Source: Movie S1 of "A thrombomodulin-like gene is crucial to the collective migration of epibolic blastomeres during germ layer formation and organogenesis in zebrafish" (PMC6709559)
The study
The authors reduce TM-b in zebrafish embryos with a morpholino and examine early cell movements, organ formation, bleeding and circulation.

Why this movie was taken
It is the wild-type (no knockdown) recording for the blood-flow measurements; a separate movie shows a TM-b morphant. According to the methods, larvae at 3 days post fertilization were mounted in 3% methylcellulose and filmed in transmitted light through a stereomicroscope at 60 frames per second. There is no fluorescent marker. In the matching figure, the trunk is seen from the side with anterior to the right, and a red box marks a single red blood cell being traced inside the caudal vein; the red box here appears to be the same kind of mark. Single panel, 9 frames. The figure used stills within 0.167 s, but the exact time span and playback rate of this file are not stated. No clock or scale bar is visible in the supplied frames.

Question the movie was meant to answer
How does an individual red blood cell travel in the caudal vein of a wild-type larva, and how far does it go between frames?

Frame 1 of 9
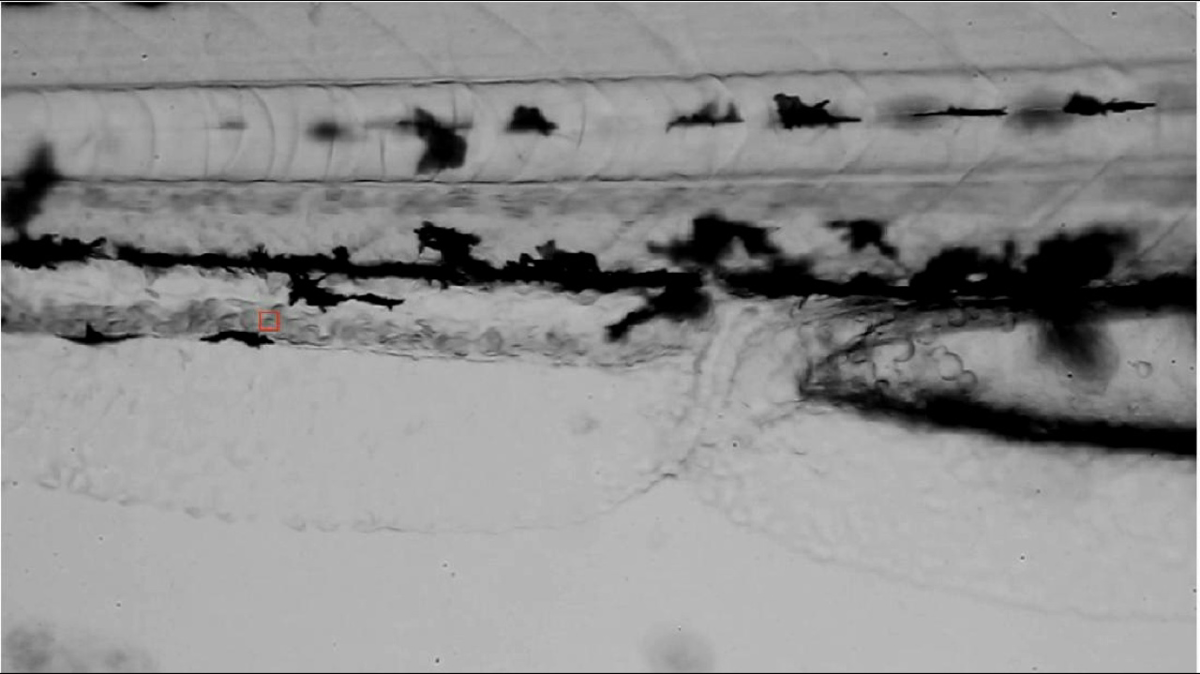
This is the blood circuit of a 3-day larva at the trunk–tail boundary, where the gut opens at the vent just behind the tapering yolk extension. The heart drives blood tailward through the dorsal aorta, which becomes the caudal artery, directly beneath the notochord and its large vacuolated cells. In zebrafish this blood turns back near the tail tip and returns headward in the caudal vein, partly through a venous plexus where blood stem cells lodge. The circulating red cells at this age are mostly nucleated primitive erythrocytes, visible here without a label because they absorb and refract light.

The vein, below the melanophore stripe, holds many rounded cells crowded along its length, so it is open and well filled, with no obvious pooling outside the vessel. The boxed erythrocyte lies among them, behind the vent. Cells in the artery look more smeared than those in the vein, which fits faster, pulsatile arterial flow, though focus could contribute.

One frame cannot show motion. If venous return is normal, the marked cell should travel headward, toward the vent, and its step between frames will give the wild-type baseline for judging whether losing TM-b, related to the anticoagulant receptor thrombomodulin, slows flow.

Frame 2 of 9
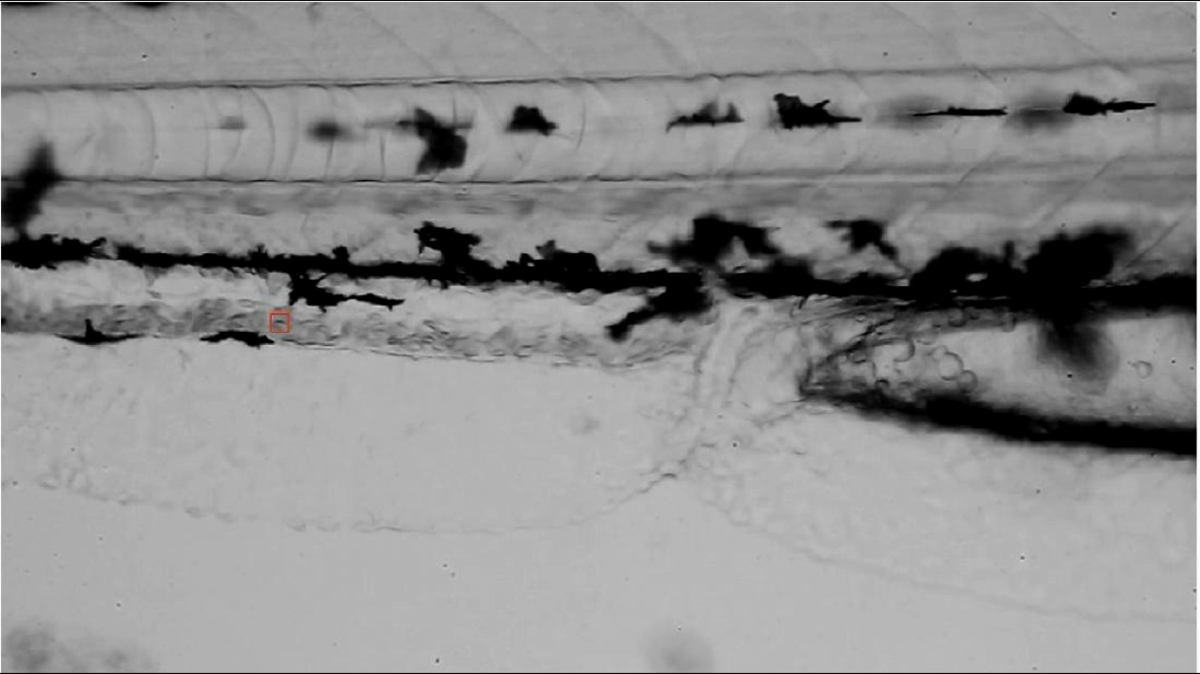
Venous blood is returning headward: the marked erythrocyte has advanced along the caudal vein toward the vent by about six-tenths of a cell diameter. The notochord and melanophores stayed put, so the cell was carried by flow, not by a body twitch. It keeps to the vein's long axis, with no sign of sticking to the wall, as expected for a cell carried in plasma down the pressure gradient from the tail to the heart.

Its neighbours moved headward by almost the same amount, so the column as a whole is moving and the marked cell is a fair marker of its stream. In the artery the pattern of cells shifted the opposite way, tailward, by about 1.7 cell diameters, roughly three times the venous step. The longer arterial streaks fit that faster flow. The gap between the two vessels is expected: the artery receives the heart's output directly, whereas the vein carries blood whose pressure has mostly been spent in the small tail vessels.

One step cannot show whether either vessel is speeding up, or separate steady from pulsed flow. Unequal later steps would favour pulsing, provided the frames are evenly spaced.

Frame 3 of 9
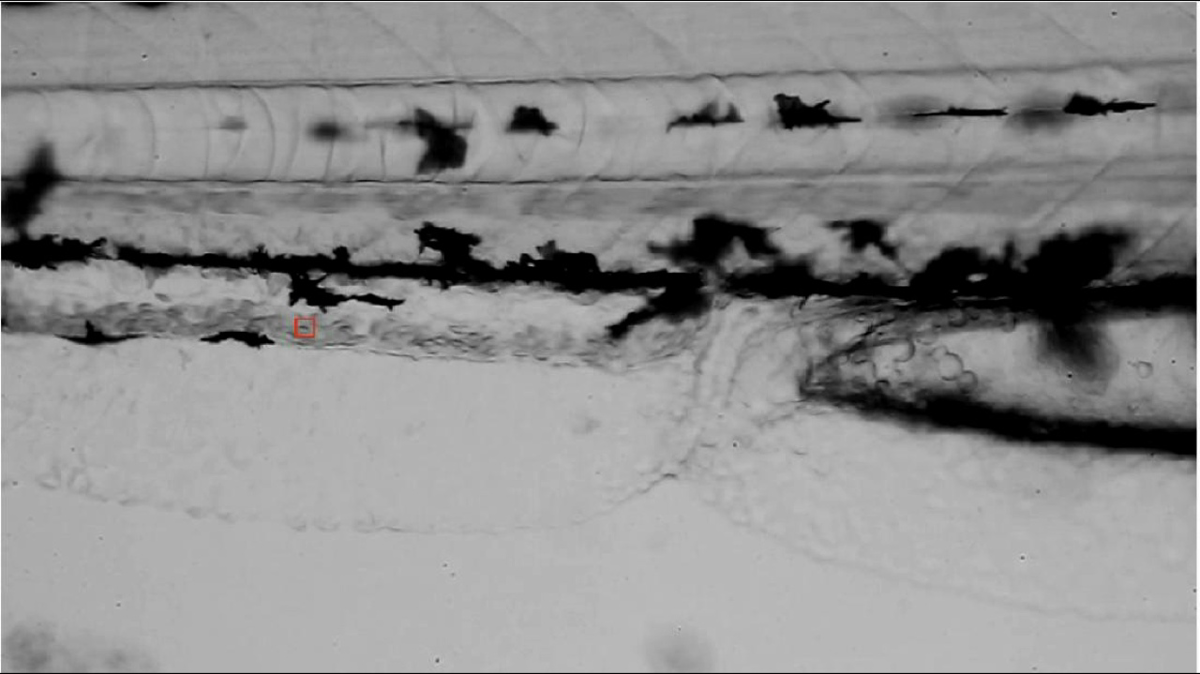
Both limbs of the circuit moved much farther in this interval: the marked erythrocyte went about 1.4 cell diameters toward the vent, more than twice its previous step. The rest of the venous column also doubled its step, so this is not an error in placing the box. The arterial pattern shifted tailward by roughly four cell diameters, again more than double. The marked cell also moved ventrally by a little under half a cell, more steeply than the vein slopes, so it drifted slightly across the lumen without catching on the endothelium.

There are two readings. A systolic pulse could have driven both vessels at once. At this age zebrafish hearts beat about two to three times per second (PMC3431338, PMC9251365), so frames 1/60 s apart would sample phases within one beat. But artery and vein rose by nearly the same factor in the same interval, whereas a pulse crossing the small tail vessels should normally reach the vein weakened or delayed. A longer time gap between these two frames, such as a skipped frame, would enlarge every step alike and is probably the simpler explanation. If a pulse is responsible, the steps should subside gradually; if the gap was longer, they should return at once.

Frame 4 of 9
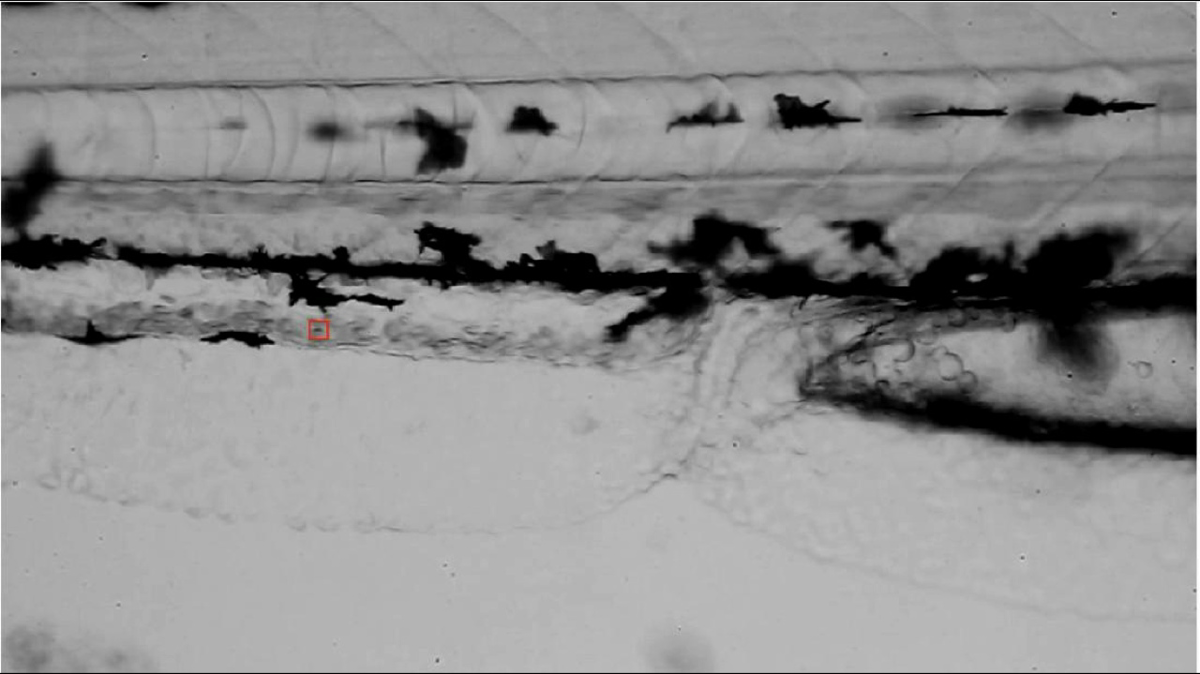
The circuit has dropped straight back to shorter steps: the marked erythrocyte moved about three-quarters of a cell diameter toward the vent, little more than half of its last step. The venous column around it shortened its step in the same way, and the arterial pattern moved tailward by about two cell diameters, less than half of its last shift. An abrupt return in both vessels together is not how a pulse should fade, so the long step before was probably a longer gap between frames. Shared across two normal intervals, it would fit the steps on either side in both vessels.

Read that way, venous flow has been gaining only gently since the start, while arterial flow is fast and close to its highest level in the sequence so far. That would place the artery near systole, though the heart itself is not in view.

A cluster of erythrocytes ahead, bordered by a paler, cell-poor gap, advanced by a similar distance to the marked cell. The red cells are therefore travelling as a loosely packed train in plasma, and the marked cell is a fair local flow tracer, although cells nearer the wall may travel more slowly.

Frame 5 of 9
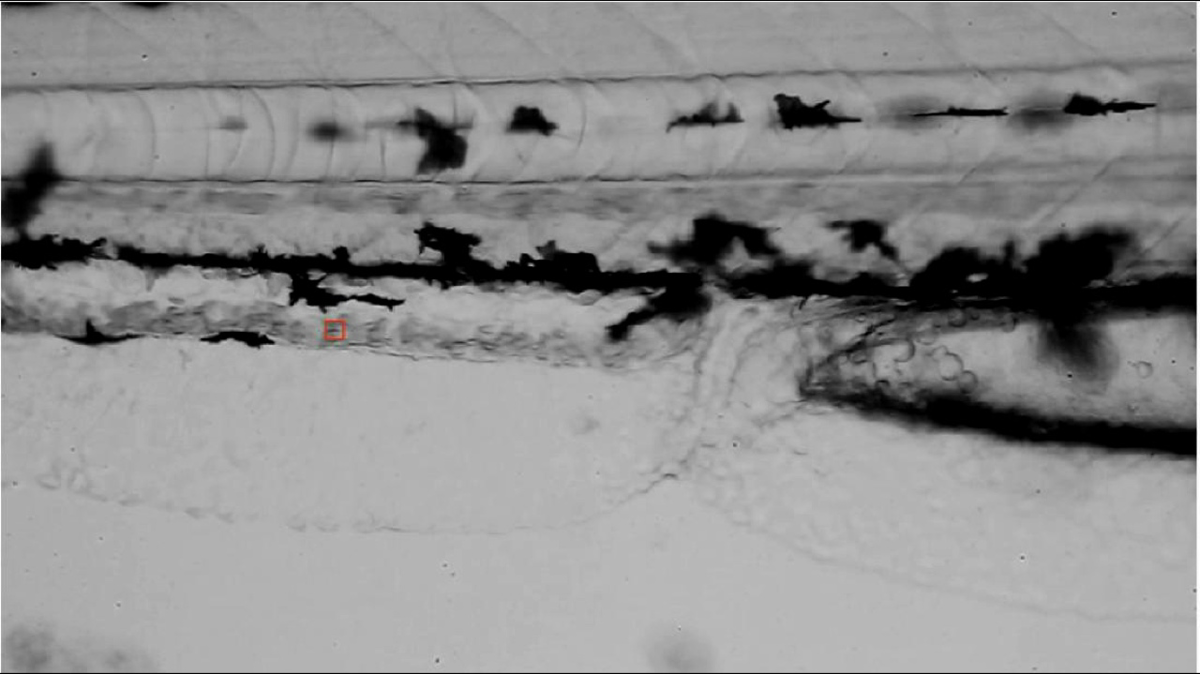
The caudal vein keeps returning blood headward, slightly faster than before: the marked erythrocyte advanced toward the vent by about nine-tenths of a cell diameter. The venous column as a whole gained a little too. The marked cell barely shifted dorsoventrally and shows no stalling, as expected for a freely carried cell.

The cells just ahead, with the pale plasma gap beyond them, kept their spacing from the marked cell, so erythrocytes in this part of the lumen travel at similar speeds. The lumen is not uniform, however. Cells along the ventral wall covered somewhat less ground, and a small dark cell at the vein's dorsal edge moved only about half as far. Slower flow near the endothelium, where plasma drags on the wall, would explain this, and it places the marked cell in the faster middle stream.

The arterial pattern again moved tailward by nearly two cell diameters, about twice the marked cell's step, so brisk delivery to the tail continues. Pressure transmitted through the tail loop, smoothed by vessel compliance and resistance, probably sustains the venous flow; these frames cannot test that directly.

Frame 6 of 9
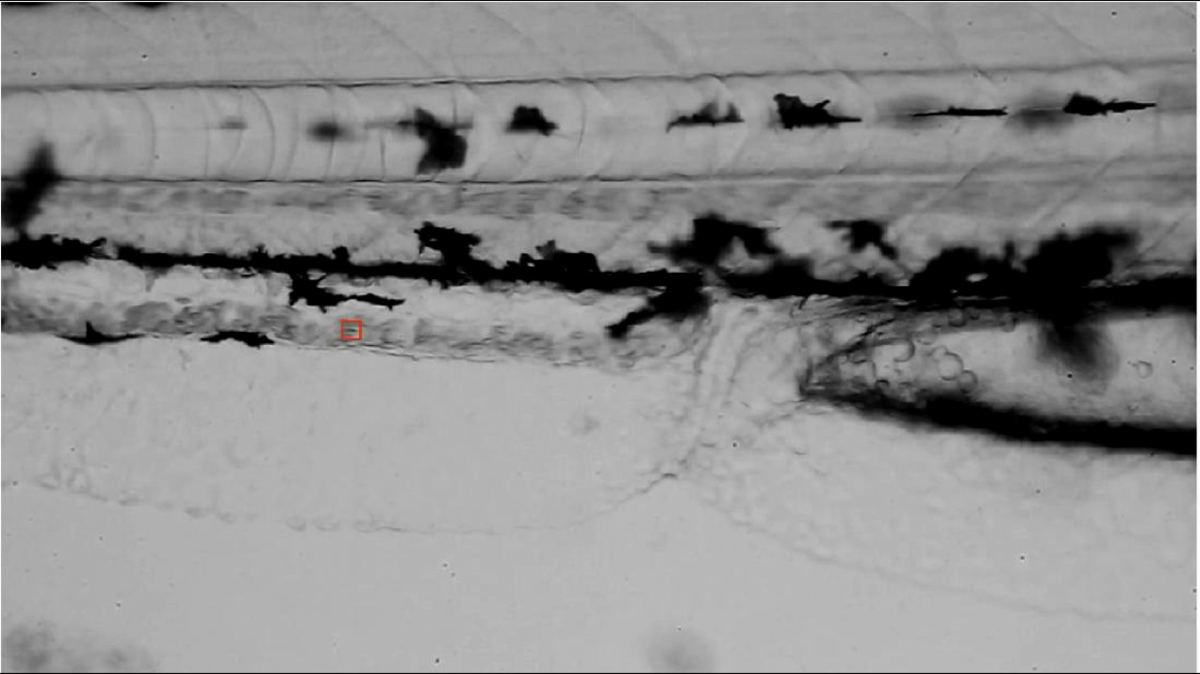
The two limbs of the circuit begin to part here: arterial flow is easing while venous return holds its pace. The arterial pattern moved tailward by about 1.4 cell diameters, clearly less than its nearly two diameters in the previous interval. The marked erythrocyte moved about nine-tenths of a cell diameter toward the vent, as in its last step, with no visible dorsoventral drift, and the venous column kept pace. The artery is therefore probably passing its systolic peak, and its decline has not reached the vein.

The cluster just ahead and the cell-poor plasma gap beyond it advanced almost equally with the marked cell, so these erythrocytes still travel as a train, with little relative slip and no sign of local obstruction. The small cell at the dorsal edge still moves only about half as far.

If each interval is 1/60 s and these cells are roughly 10 µm across (assumed, without a scale bar), the marked cell's speed would be about half a millimetre per second. Even then, the sequence so far would cover only a fraction of a typical heartbeat, so the similar venous steps do not rule out pulsed venous flow.

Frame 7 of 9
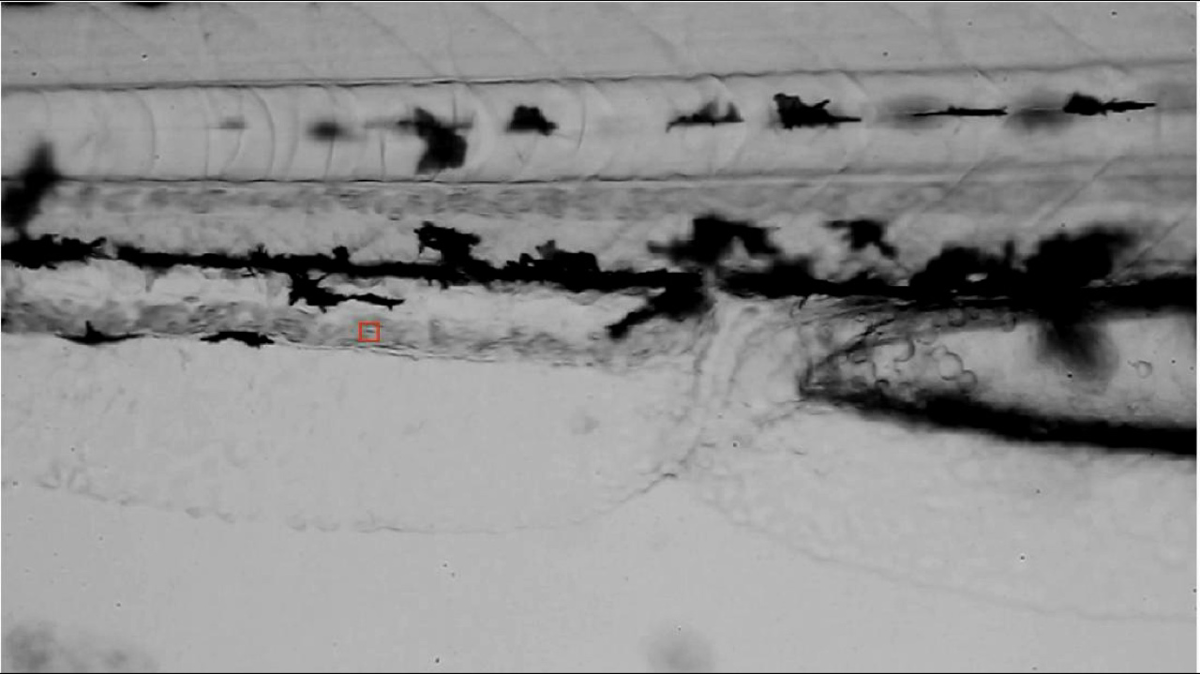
The caudal vein is still moving blood headward without a visible pause: the marked erythrocyte advanced toward the vent by about one cell diameter, with a very slight ventral shift that follows the vein's slope. The cells and the plasma-gap border ahead moved a similar or slightly smaller distance, so the erythrocytes still travel largely together. Small differences could reflect shear between cells at different depths.

The marked cell's dark core is paler now, perhaps because the cell turned or shifted in depth. A dark body still lies where its path predicts and at the same place in the train, so its identity is reasonably secure.

Arterial flow eases further: the pattern moved tailward by about 1.2 cell diameters, and some cells look shorter and more distinct than the previous smears, as slower cells should within one exposure. The vein's undiminished step against this falling arterial flow fits venous flow being damped or delayed relative to the artery. It may be sustained by blood already stored in the tail vessels, though that storage is a guess.

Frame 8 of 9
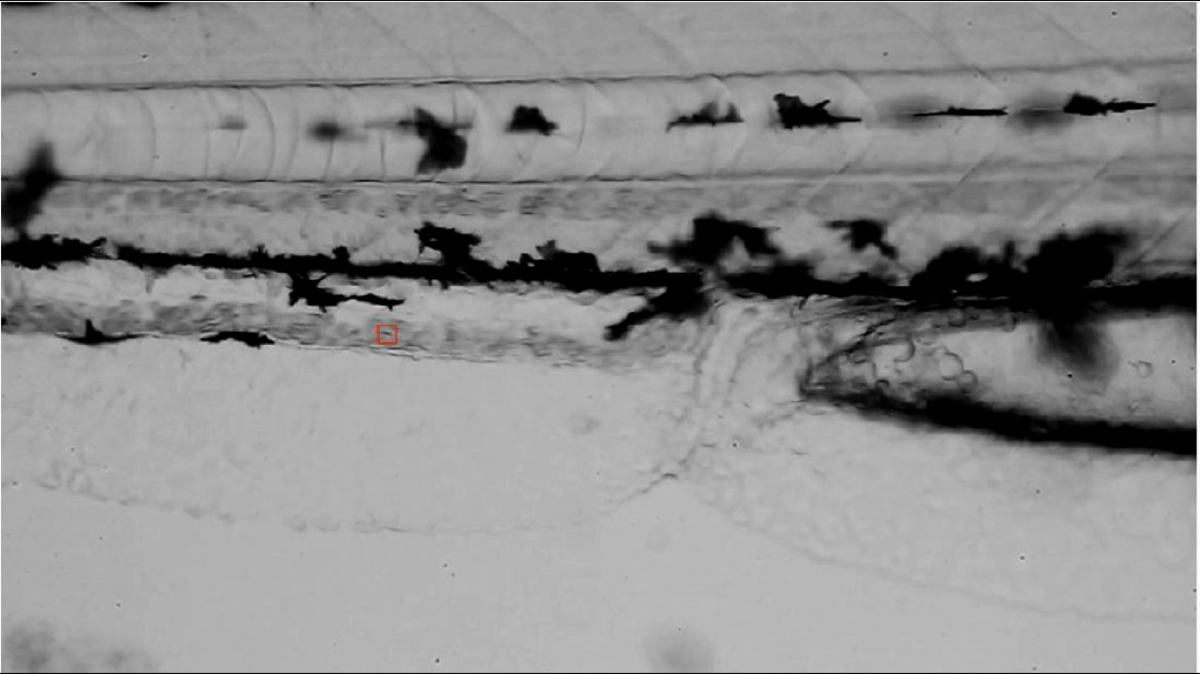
The caudal vein keeps carrying blood headward at its established pace: the marked erythrocyte moved toward the vent by about one cell diameter, with a slight ventral shift along the vessel's slope. Its dark core is a little clearer again, as a small turn or depth change would allow.

The small dark cell at the vein's dorsal edge advanced about four-tenths as far. It has lagged in the same way over the preceding intervals while moving steadily headward. This fits slower flow near the endothelium rather than a cell held by the wall, and the marked cell represents its own stream rather than the whole lumen.

In the artery, the pattern moved tailward by slightly less than one cell diameter, about half of its early rate, and more erythrocytes now appear as separate, rounded bodies. Arterial flow is therefore still easing, probably toward diastole. The vein has not slowed with it, as expected if vessel compliance and the resistance of the tail loop damp or delay the pulse before it reaches the venous side.

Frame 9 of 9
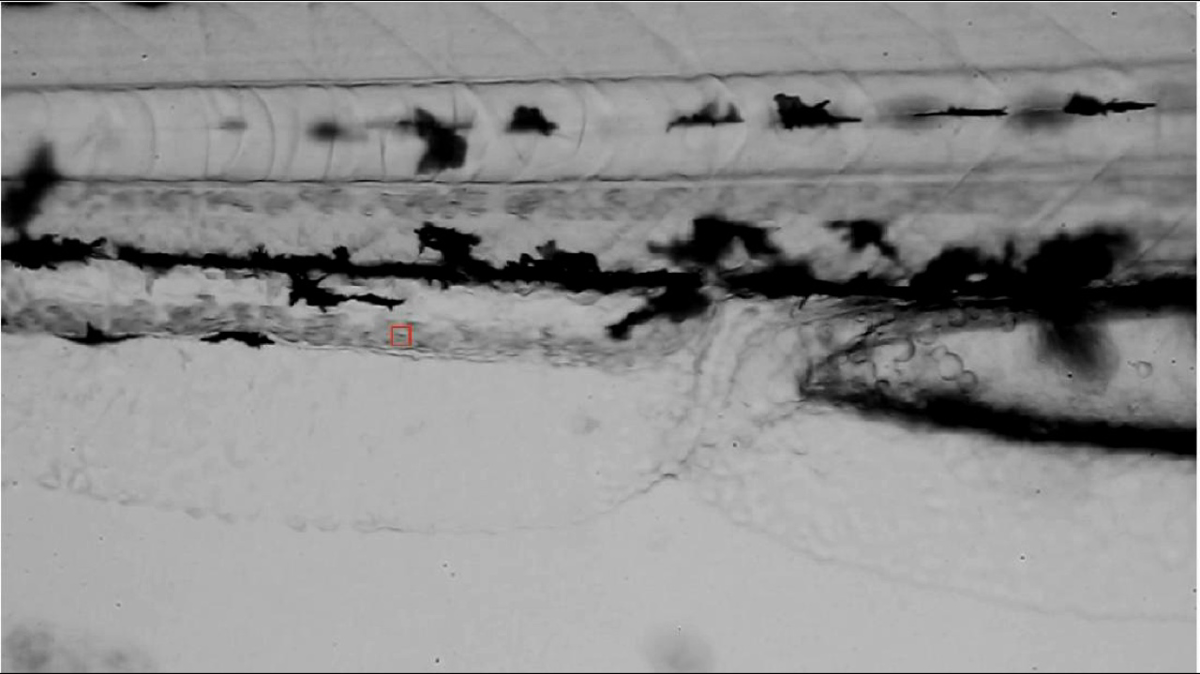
The caudal vein is still returning blood headward: the marked erythrocyte advanced about eight-tenths of a cell diameter toward the vent, dipping slightly with the vessel. Its own step is a little shorter, but the surrounding column kept its pace, so this is not a clear slowing of the vein. Its dark core is paler again, so its identity leans partly on its place in the train. The small cell at the dorsal edge again moved about half as far, which strengthens the case for slower flow near the endothelium.

Arterial flow has eased until it no longer outruns the vein. The arterial pattern moved tailward by about eight-tenths of a cell diameter, roughly half of its first step and nearly equal to the marked cell's. One limb of the circuit has thus swung widely while the other has barely changed.

Over eight intervals the marked cell travelled about seven and a half cell diameters, with no stall or reversal. At 1/60 s per frame and 10 µm per cell, its later pace is about 0.55 mm/s. This is the wild-type baseline: an open vein with freely carried cells. The sequence is probably too short to cover a full heartbeat, so it cannot settle how pulsatile the venous flow is, nor by itself show what TM-b does.

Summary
The heart drives blood tailward through the artery beneath the notochord, and the caudal vein returns it headward. The vein is open and crowded with red cells. From frame 1 to frame 9, the marked erythrocyte moved toward the vent, following the vessel's slight ventral slope without stalling or reversing. The step between frames 2 and 3 was about twice its neighbours, but the whole venous column and the arterial cells lengthened their steps by a similar factor and then dropped straight back. The time gap between those frames was therefore probably longer, for example a skipped frame, although a brief pulse cannot be excluded. Apart from that, venous flow rose gently over the first frames and then held steady. Arterial flow started about three times faster than venous flow, then eased from frame 5 onward until its step nearly equalled the marked cell's by frames 8–9. Cells near the ventral wall, and a small cell at the dorsal edge, lagged behind the middle stream. If frames are 1/60 s apart, the sequence lasts about 0.13–0.15 s, less than half of a typical heartbeat of 0.3–0.45 s at this age (137–186 beats per minute; PMC3431338, PMC9251365). The surrounding tissue stayed still, so flow carried the cells.

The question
This movie answers the question partly. Frames 1–9 clearly show one boxed erythrocyte carried headward along the vein. It travelled about seven and a half cell diameters over eight intervals: about 0.6, then 1.4, then 0.75 to 1 per frame. Neighbouring cells made matching steps, so the box follows real flow, even in frames 7 and 9 where the cell's dark core is paler. Absolute speed remains uncertain: assuming 1/60 s intervals and 10 µm cells, the later pace is about 0.55 mm/s. On the same assumptions the artery falls from about 1 to 0.5 mm/s, within the range reported for the aorta at this age (PMC3431338). In the companion morphant clip the boxed cell moves only about a tenth as far over a similar number of frames, but timing there is also uncertain. One cell per fish over so short a time cannot represent the whole vein or establish the effect of TM-b loss.

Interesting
First, arterial flow fell by about half between frames 4 and 9 while venous flow kept its pace. Vessel compliance and tail-loop resistance may damp or delay the arterial pulse. My confidence is moderate for the divergence, which both vessels' displacements show, and low for its cause, because less than one beat was filmed. Recording several beats at higher frame rate, with both vessels and the heart timed together, would test this.

Second, the small dorsal-edge cell moved only about four-tenths as far as the marked cell over the whole movie, yet it never stopped. It is most likely an erythrocyte or other blood cell in slow near-wall flow, or in a neighbouring slower channel; at roughly 0.2 mm/s it is unlikely to be held firmly by the endothelium. My confidence is moderate for the slow flow and low for its identity. Velocity profiles in gata1 reporter fish, with endothelial and leukocyte markers, would distinguish these.

Third, the marked erythrocyte's dark core paled in frame 7, recovered slightly and paled again in frame 9, although its overall contrast changed little. It may be turning in shear or changing depth. My confidence is low. Fast light-sheet imaging of sparsely labelled erythrocytes would separate rotation from depth change.

